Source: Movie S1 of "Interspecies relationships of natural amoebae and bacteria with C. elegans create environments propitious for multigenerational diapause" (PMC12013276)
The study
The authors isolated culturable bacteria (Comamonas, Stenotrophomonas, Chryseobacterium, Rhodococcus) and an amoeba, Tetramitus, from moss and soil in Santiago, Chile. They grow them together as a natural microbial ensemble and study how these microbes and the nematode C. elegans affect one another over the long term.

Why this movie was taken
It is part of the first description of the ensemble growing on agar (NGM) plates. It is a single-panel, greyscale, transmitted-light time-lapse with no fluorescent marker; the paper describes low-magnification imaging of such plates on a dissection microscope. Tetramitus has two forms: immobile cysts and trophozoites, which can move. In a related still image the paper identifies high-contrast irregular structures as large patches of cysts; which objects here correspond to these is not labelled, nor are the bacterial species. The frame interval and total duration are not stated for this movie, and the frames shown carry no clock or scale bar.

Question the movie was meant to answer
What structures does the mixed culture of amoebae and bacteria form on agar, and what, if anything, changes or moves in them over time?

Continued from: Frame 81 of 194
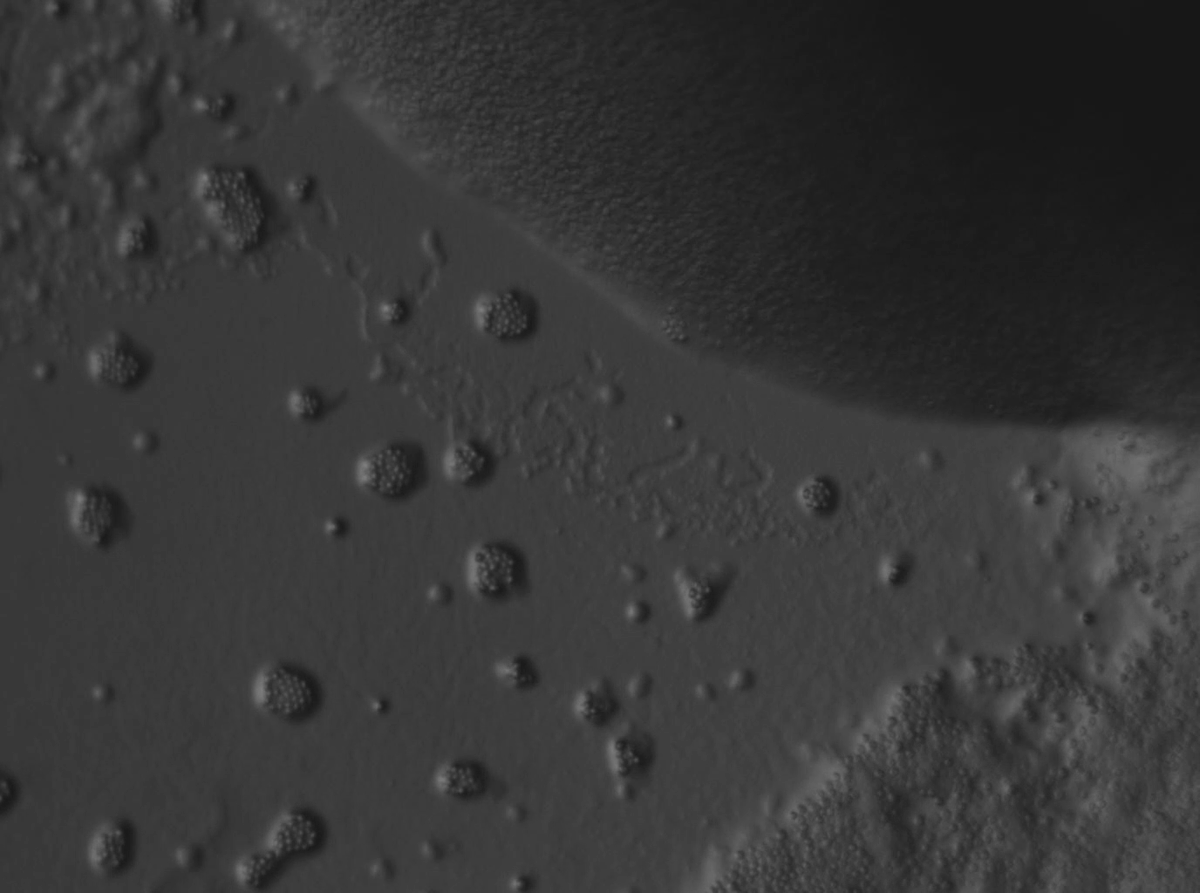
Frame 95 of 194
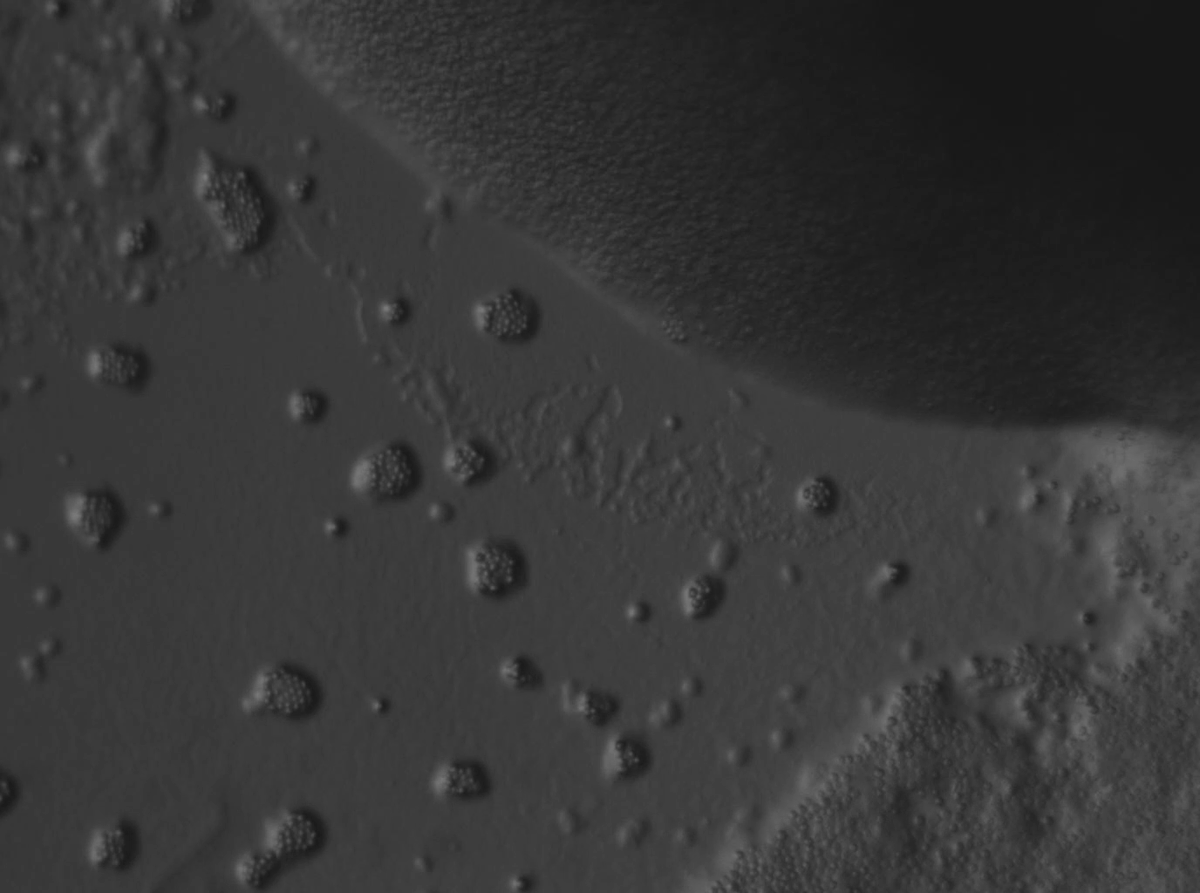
Trophozoites are pulling away from a mound and exposing what lies beneath. The angular mound beyond the film first drew out a smooth, tapered tail. Smooth cells then separated from the tail, and the mound was left compact and round with its granules in place. This supports the earlier reading that visiting amoebae stretched its outline. The compact body recently drawn to its flank is no longer distinct, so it may lie against the granules or may have been a resting amoeba that left. The slow release probably reflects adhesion to the mound while pseudopods pull the cell forward.

The straight-moving cell pulled free of the small midfield mound and crawled on into the film, so its stop was brief. At the compact granule near the rough patch, a visitor changed sides without dislodging it, while the large lower mound gained a new smooth lobe. The cell drawing a line near the colony reached the margin as its track faded, another probable move to dense food.

More smooth cells now lie along the rough patch's edge, probably having crawled out of it, although division or excystment cannot be excluded. The wrinkled corner patch has elongated, and the colony margin beside it continues its slow advance.

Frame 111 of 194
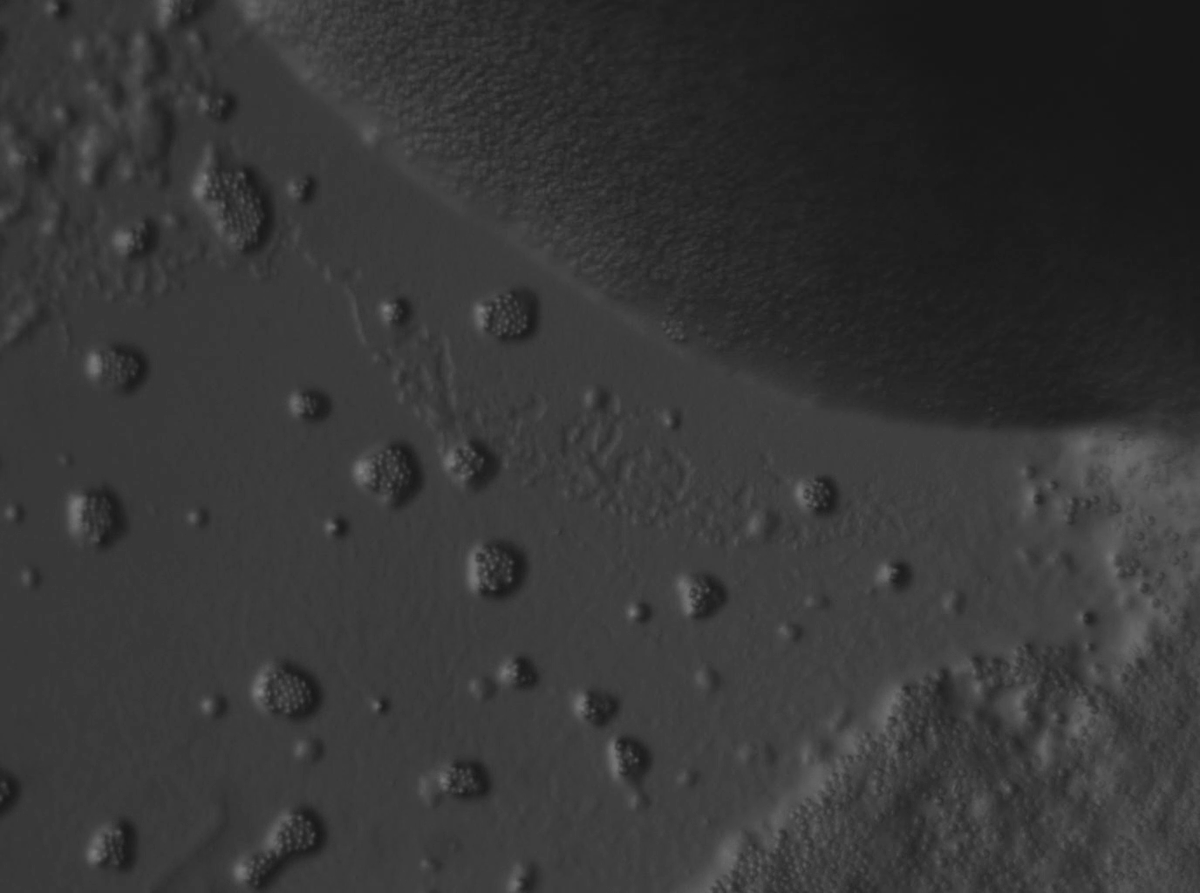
Trophozoites are feeding into the colony from the open agar. One cell resting by the margin becomes indistinct there early on; a second, from near the corner, later reaches the rim and sits as a bulge. A third leaves the film, reaches the margin and disappears from view. They probably enter the dense bacteria, but none is seen to emerge here, so whether they return is open.

Elsewhere the visits continue. The large lower mound's lobe detached partway through, leaving the granular core in place. The visitor above a mound near the rough patch left for the film, creeping through it slowly, perhaps grazing thin bacteria. At the isolated compact granule, a cell approached, stretched against it, then drew in.

The film's ridges have softened and rearranged, consistent with grazing or redistribution. In the corner, the wrinkled patch split into separate lobes, so that gathering was temporary. The mounds keep their places, while the colony's slope goes on churning and its rim on the corner side gains about another granule's width. Arriving amoebae could add to that spread, though bacterial growth would look the same.

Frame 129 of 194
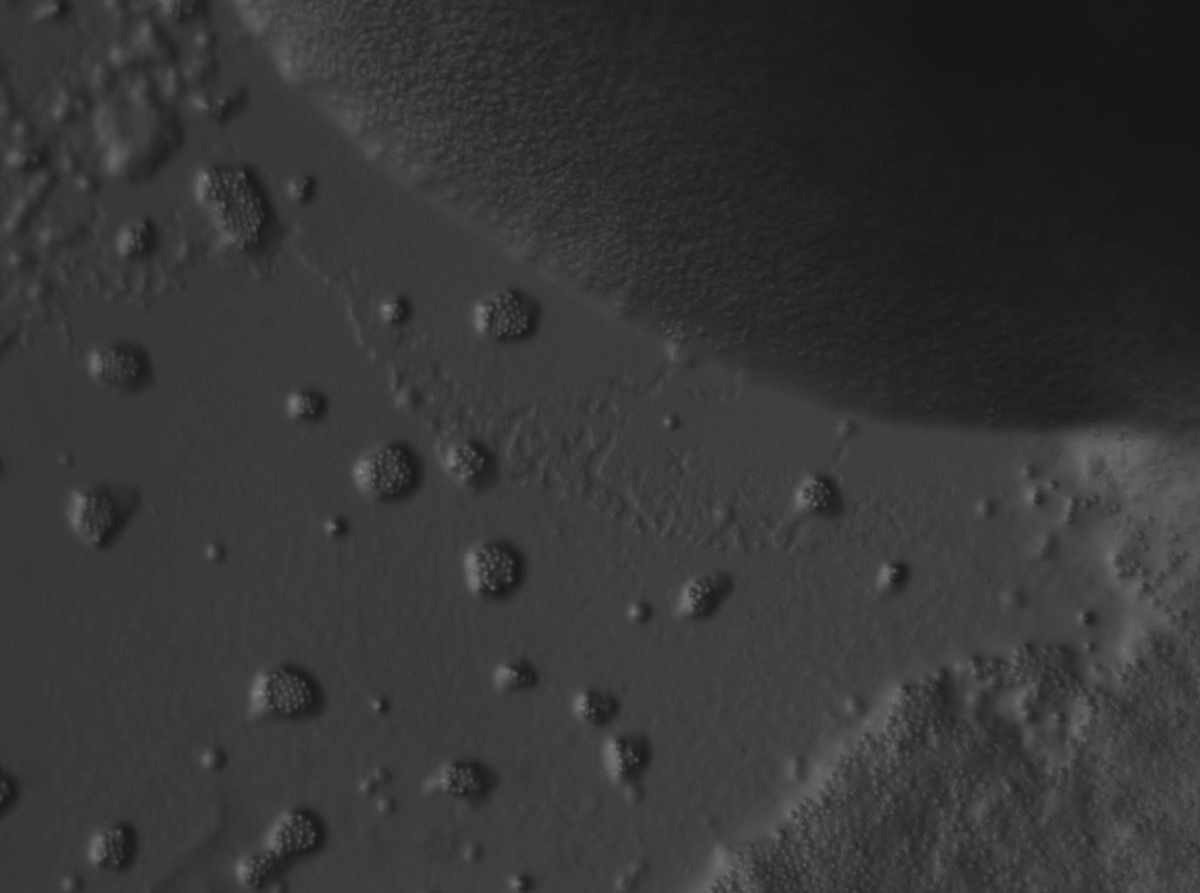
A trophozoite uses a mound as a stopping point on the way to the colony. A cell grazing or crossing the film closed on the mound nearest its rough-patch end and merged with its flank. Late in the interval a smooth body drew out on the opposite side and now stands near the colony margin, joined to the mound by a fresh line. The same amoeba may have rounded the mound, or another was already there. A second cell crawled along the film's edge, then turned to the colony margin, also leaving a line.

On two mounds beyond the film, smooth lobes move from one flank to another while the granules stay put, so resident amoebae are probably circling the cyst-like cores.

The open agar beside the rough patch now holds fewer free cells; they probably joined mounds or the patch. The corner lobes have regrouped into a rounded mass, so that gathering is recurrent rather than simply temporary. The rim there carries more bulges, perhaps from arriving amoebae, and has moved on by rather more than a granule's width. Farther along, the colony has begun to spread around a fixed granule cluster that lay at its edge.

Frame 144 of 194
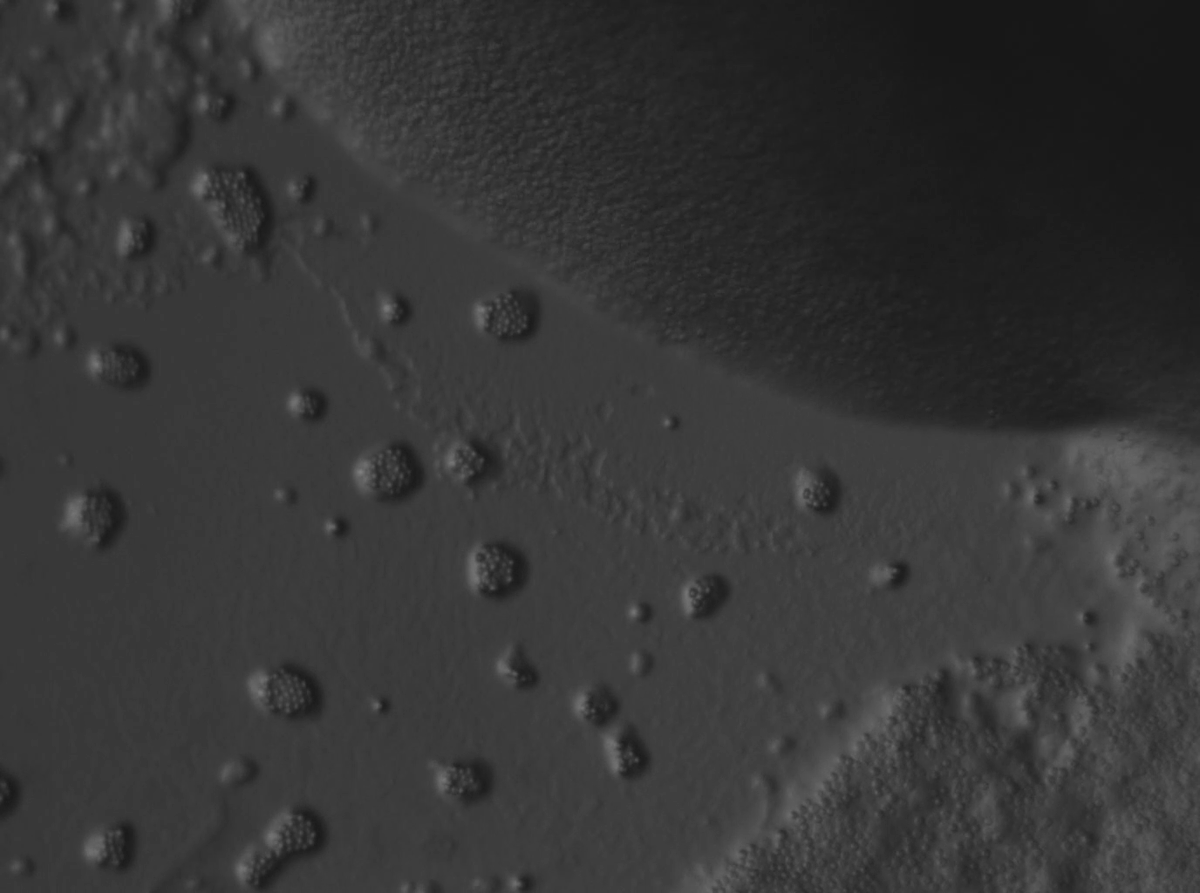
Trophozoites are leaving several mounds at once, in different directions, so the mounds do not only serve cells bound for the colony. The mound below the film extended a smooth tail; a cell broke free and crept toward the rough patch, leaving a rounder granular core. The large lower mound also released a cell, which met a second one already on the agar. The two now look like a single body, probably through contact or overlap; fusion cannot be inferred. Later, another mound nearby shed a cell, and small bodies emerged beside the elongated mound near the corner and spread onto open agar.

At the colony, the two cells at the margin became indistinct there and their lines faded, again consistent with entry into the dense bacteria and quick track relaxation. The film's fringe facing the colony has smoothed. Free cells are again visible beside the rough patch, so their earlier scarcity was temporary.

The corner mass has become lower and less distinct. The rim toward the corner has advanced by more than a granule's width, and the granule cluster once at the colony's edge now lies inside it, still in the same arrangement. The mass therefore flows around fixed granules instead of pushing them ahead.

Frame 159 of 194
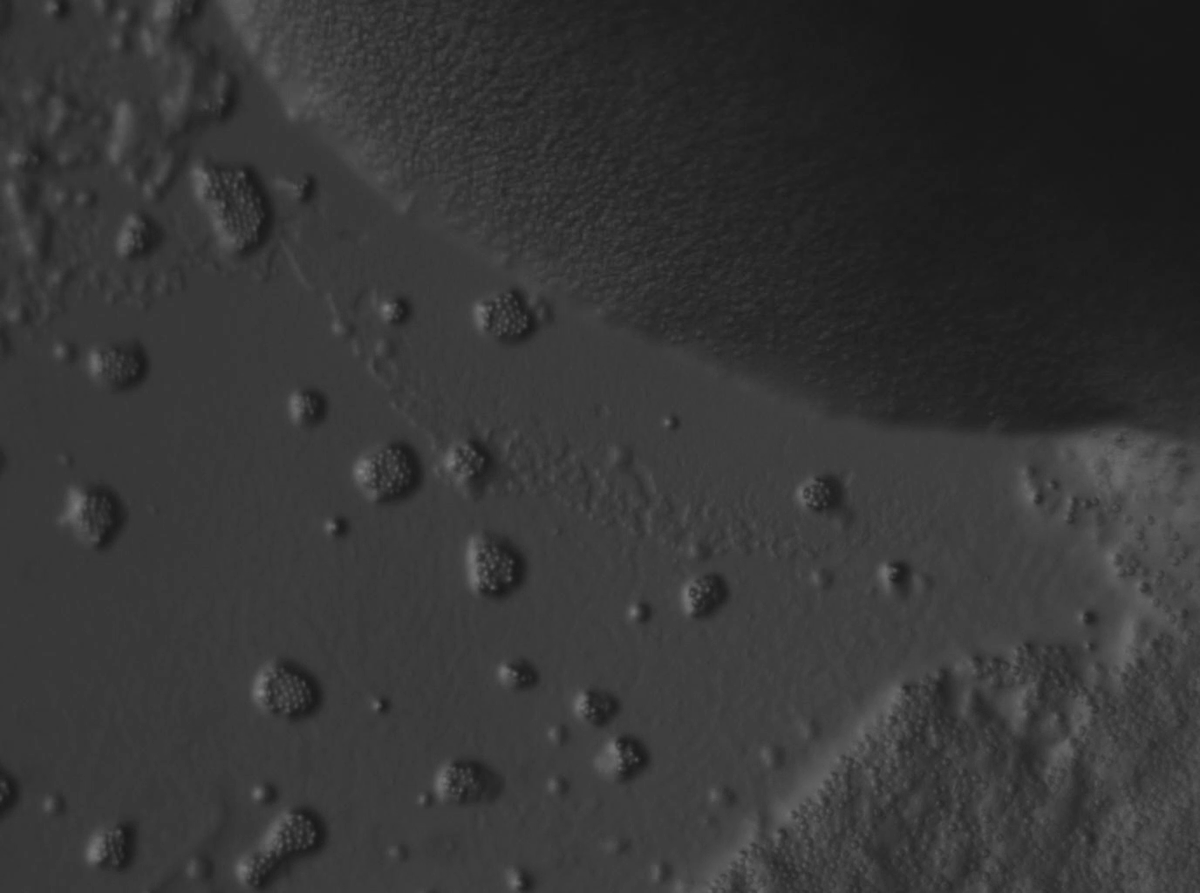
The trophozoites keep exposing and re-covering the granular cores. The paired mounds beyond the film lost the smooth material bridging them and now stand apart, while a neighbouring mound shed its smooth lobe and several free cells appeared nearby. The mound between the film and the rough patch also changed, its smooth cap giving way to exposed granules with a small tail on the opposite side. Other mounds gained lobes.

Between two consecutive frames early in this interval, nearly all mobile cells jump while the cores stay still, so some time is probably missing and speeds cannot be compared across it.

The two cells that had come together below the large lower mound stretched and then separated into distinct bodies, which supports contact over fusion, although division is possible. One crawled off; the other slowed near the elongated mound beside it.

Near the corner, the two small bodies headed for the colony, leaving a brief line, and a small bulge now marks the margin there. They probably joined the dense bacteria. The gathered mass in the corner broke into ridges and strands. The granular cores remain stable, but the colony rim is still advancing and has closed much of the gap to the nearest mound.

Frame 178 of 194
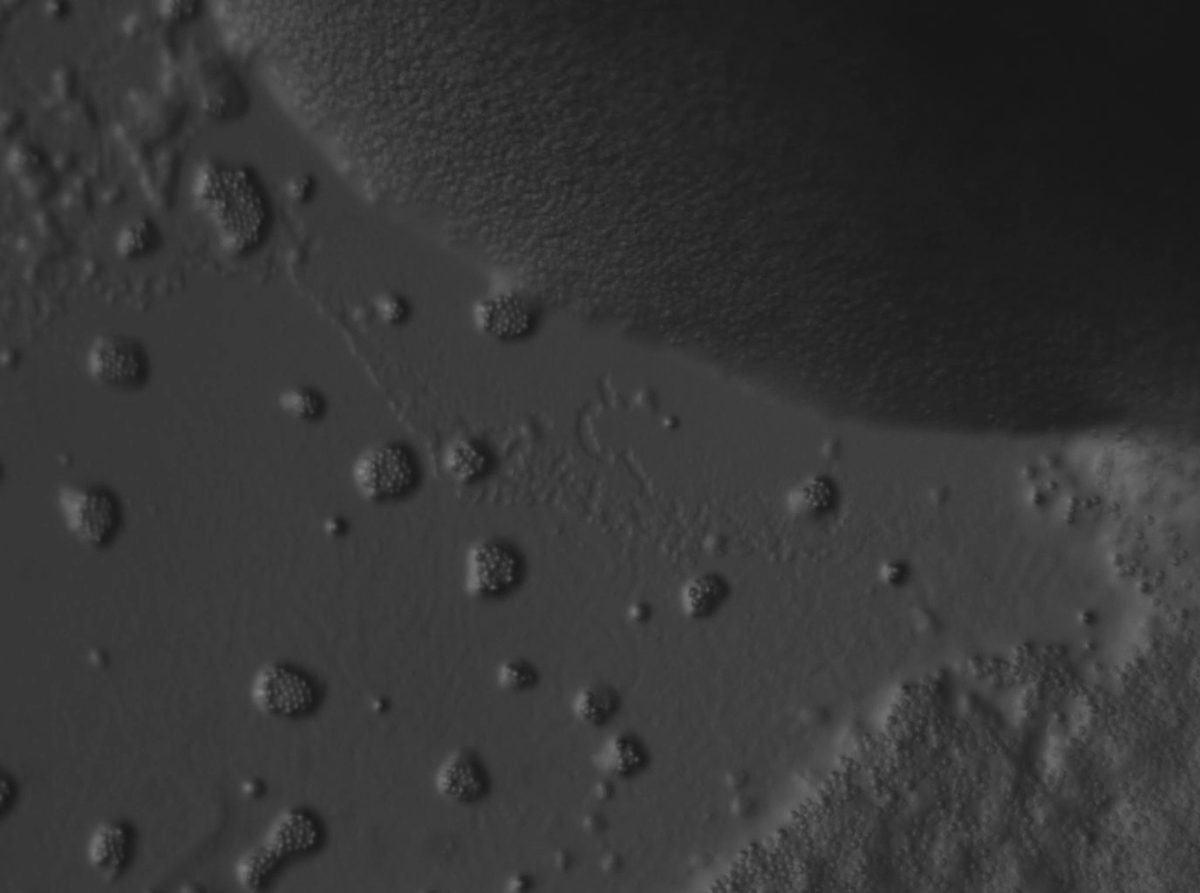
The trophozoites do not simply steer from the film to the colony. One crawled out of the film, drawing a line behind it, and headed toward the dense bacteria. It then curved back before reaching the margin and now stands near an isolated compact body, with its hooked path still visible, much as another amoeba turned away earlier. Such a turn fits exploratory, pseudopod-led searching better than steady attraction to the colony, though local food or surface fluid could also deflect it. Another cell crossed the emptier agar on a fairly steady course, so movement style varies.

At the compact granule near the rough patch, the visitor left toward the patch and the granule stayed. Below the paired mounds, free cells formed a loose, changing string. Several mounds gained or lost lobes around fixed cores. The cell that had slowed after separating from its partner has since kept within about a body length, possibly settling.

The colony reaches a mound here. Its rim, still churning just behind the edge, advanced by one to two granule widths and now presses against the nearest mound, whose granules have not shifted. The corner strands swelled into a broad mass, then partly broke up, leaving a rounded mound beside the colony.

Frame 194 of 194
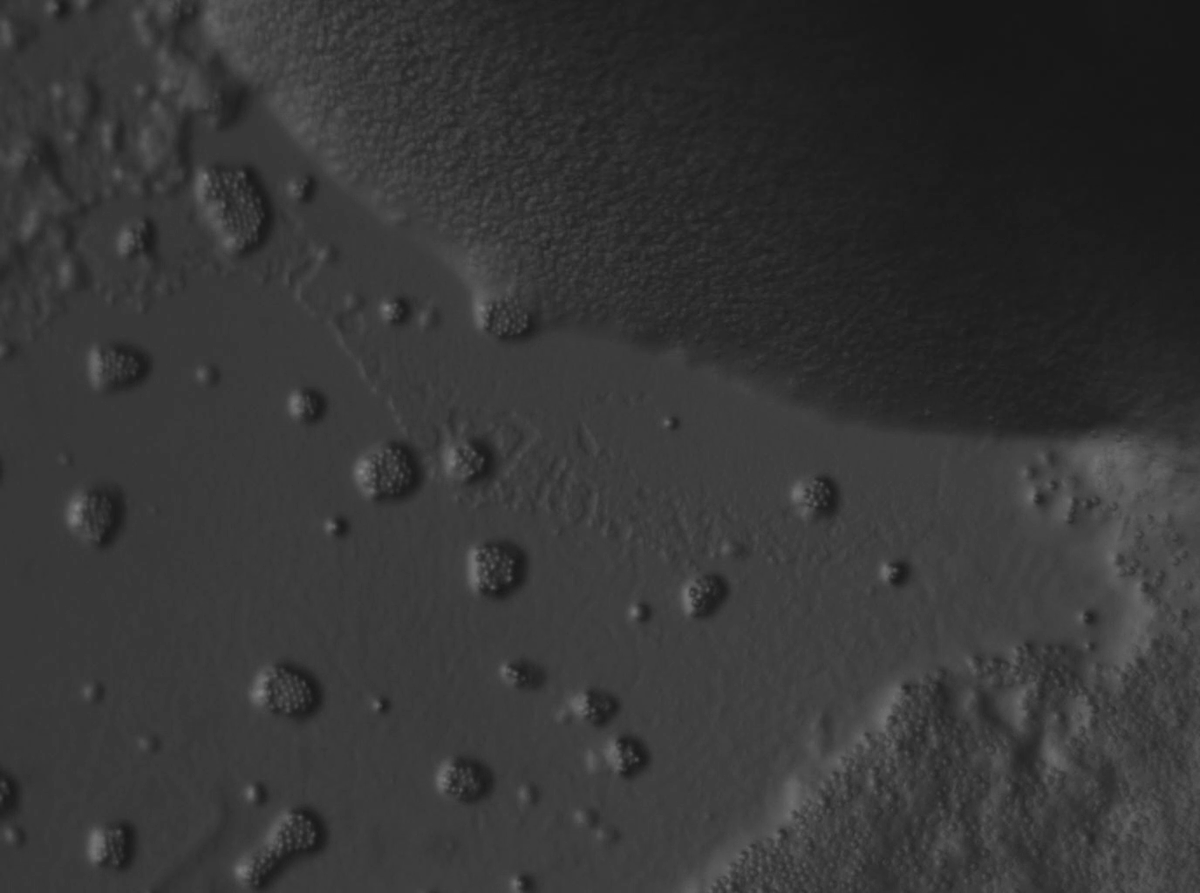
The trophozoites keep foraging to the end. The amoeba that had hooked away from the colony left the compact body, crawled to the colony margin after all and became indistinct there as its track faded, so its turn was a detour. A cell above the mound nearest the rough patch's bay also reached the margin, probably to feed.

Beyond the film, one round mound stretched, narrowed and released a smooth cell onto open agar, while its granules stayed put. This again fits an amoeba pulling free of a cyst cluster. A neighbouring mound lost its tapered lobe.

The rim has spread on both sides of the mound it reached, beginning to wrap it without moving its granules. Bacterial spreading, fluid wetting or arriving amoebae could explain this. The film has become short ridges, and the corner mass has regrouped.

The two crawlers that rounded up early are still compact and in place, so their change has lasted; encystment is the likeliest reading, though no wall is visible. Overall, mobile amoebae circulate among fixed, cyst-like clusters while a churning, amoeba- or bacteria-driven mass slowly spreads. Dormancy, ingestion and bacterial identity remain inferred.

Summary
Tetramitus trophozoites, probably grazing bacteria, circulate among fixed granular clusters and a thick mass that slowly spreads. From frame 2, granule-packed mounds, probably cyst clusters, dot the agar between this mass, probably a bacterial colony, and a rough granular patch. Smooth cells attach to mounds, stretch around them and leave, exposing the same granular cores throughout. From frames 2–14 onward, several cross to the colony, drawing winding tracks that later fade, and become indistinct there, probably to feed. One cell probably divides (frames 26–29). Two crawlers stop, round up by about frame 49 and stay in place to the end, as encysting amoebae would.

The mass's visible slope churns: its relief is largely replaced between frames, while mounds and patch granules persist. Its rim creeps forward by about a dozen granule widths toward the corner, but only about three beside the rough patch. It engulfs a granule cluster without displacing it and meets a fixed mound by frame 178. The film breaks into short ridges, and the corner gathering repeatedly forms and disperses.

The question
The movie answers partly. It clearly shows a thick colony-like mass, a rough granular patch, discrete granular mounds, isolated compact bodies, a thin film and a changing crowd in the corner. Smooth, deformable cells crawl, and the mass's slope is in constant motion. Mound cores and the patch's granular edge stay put from frame 2 to frame 194, though visitors alter mound outlines and one compact body was drawn to a mound (frames 73–78). The movie does not establish that the granules are cysts, which bacteria are present, or that amoebae ingest them. Without a clock or scale, and with time probably missing after frame 147, no speed can be given.

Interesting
First, trophozoites repeatedly visit granular mounds. Mounds may retain bacteria, or be adhesive places where amoebae gather and encyst; in Acanthamoeba, aggregation precedes encystment (PMC9806144). Here, however, the two crawlers that rounded up did so alone. Visiting is well supported; its purpose is not. A cyst-wall stain, labelled bacteria and tracking against a random-encounter model would test this.

Second, crawling amoebae leave short-lived tracks, with the cell visible at the tip (frames 2–14, 40–70 and 160–178). What the tracks contain is uncertain: furrows in surface fluid, or bacteria carried along that might seed new sites. Fluorescent bacteria, varied agar wetness and sampling along tracks would help.

Third, the thick mass advances unevenly while its pebbled slope churns. In the same study's movie of amoebae spreading over a lawn, smooth, still bacteria become pebbled and restless once amoebae cover them. The slope here is therefore probably crowded with trophozoites, which could drive the advance, but motile bacteria or fluid could contribute. The advance and churning are clear; the cause is not. Comparing colonies with and without amoebae, both labelled, would separate these explanations.

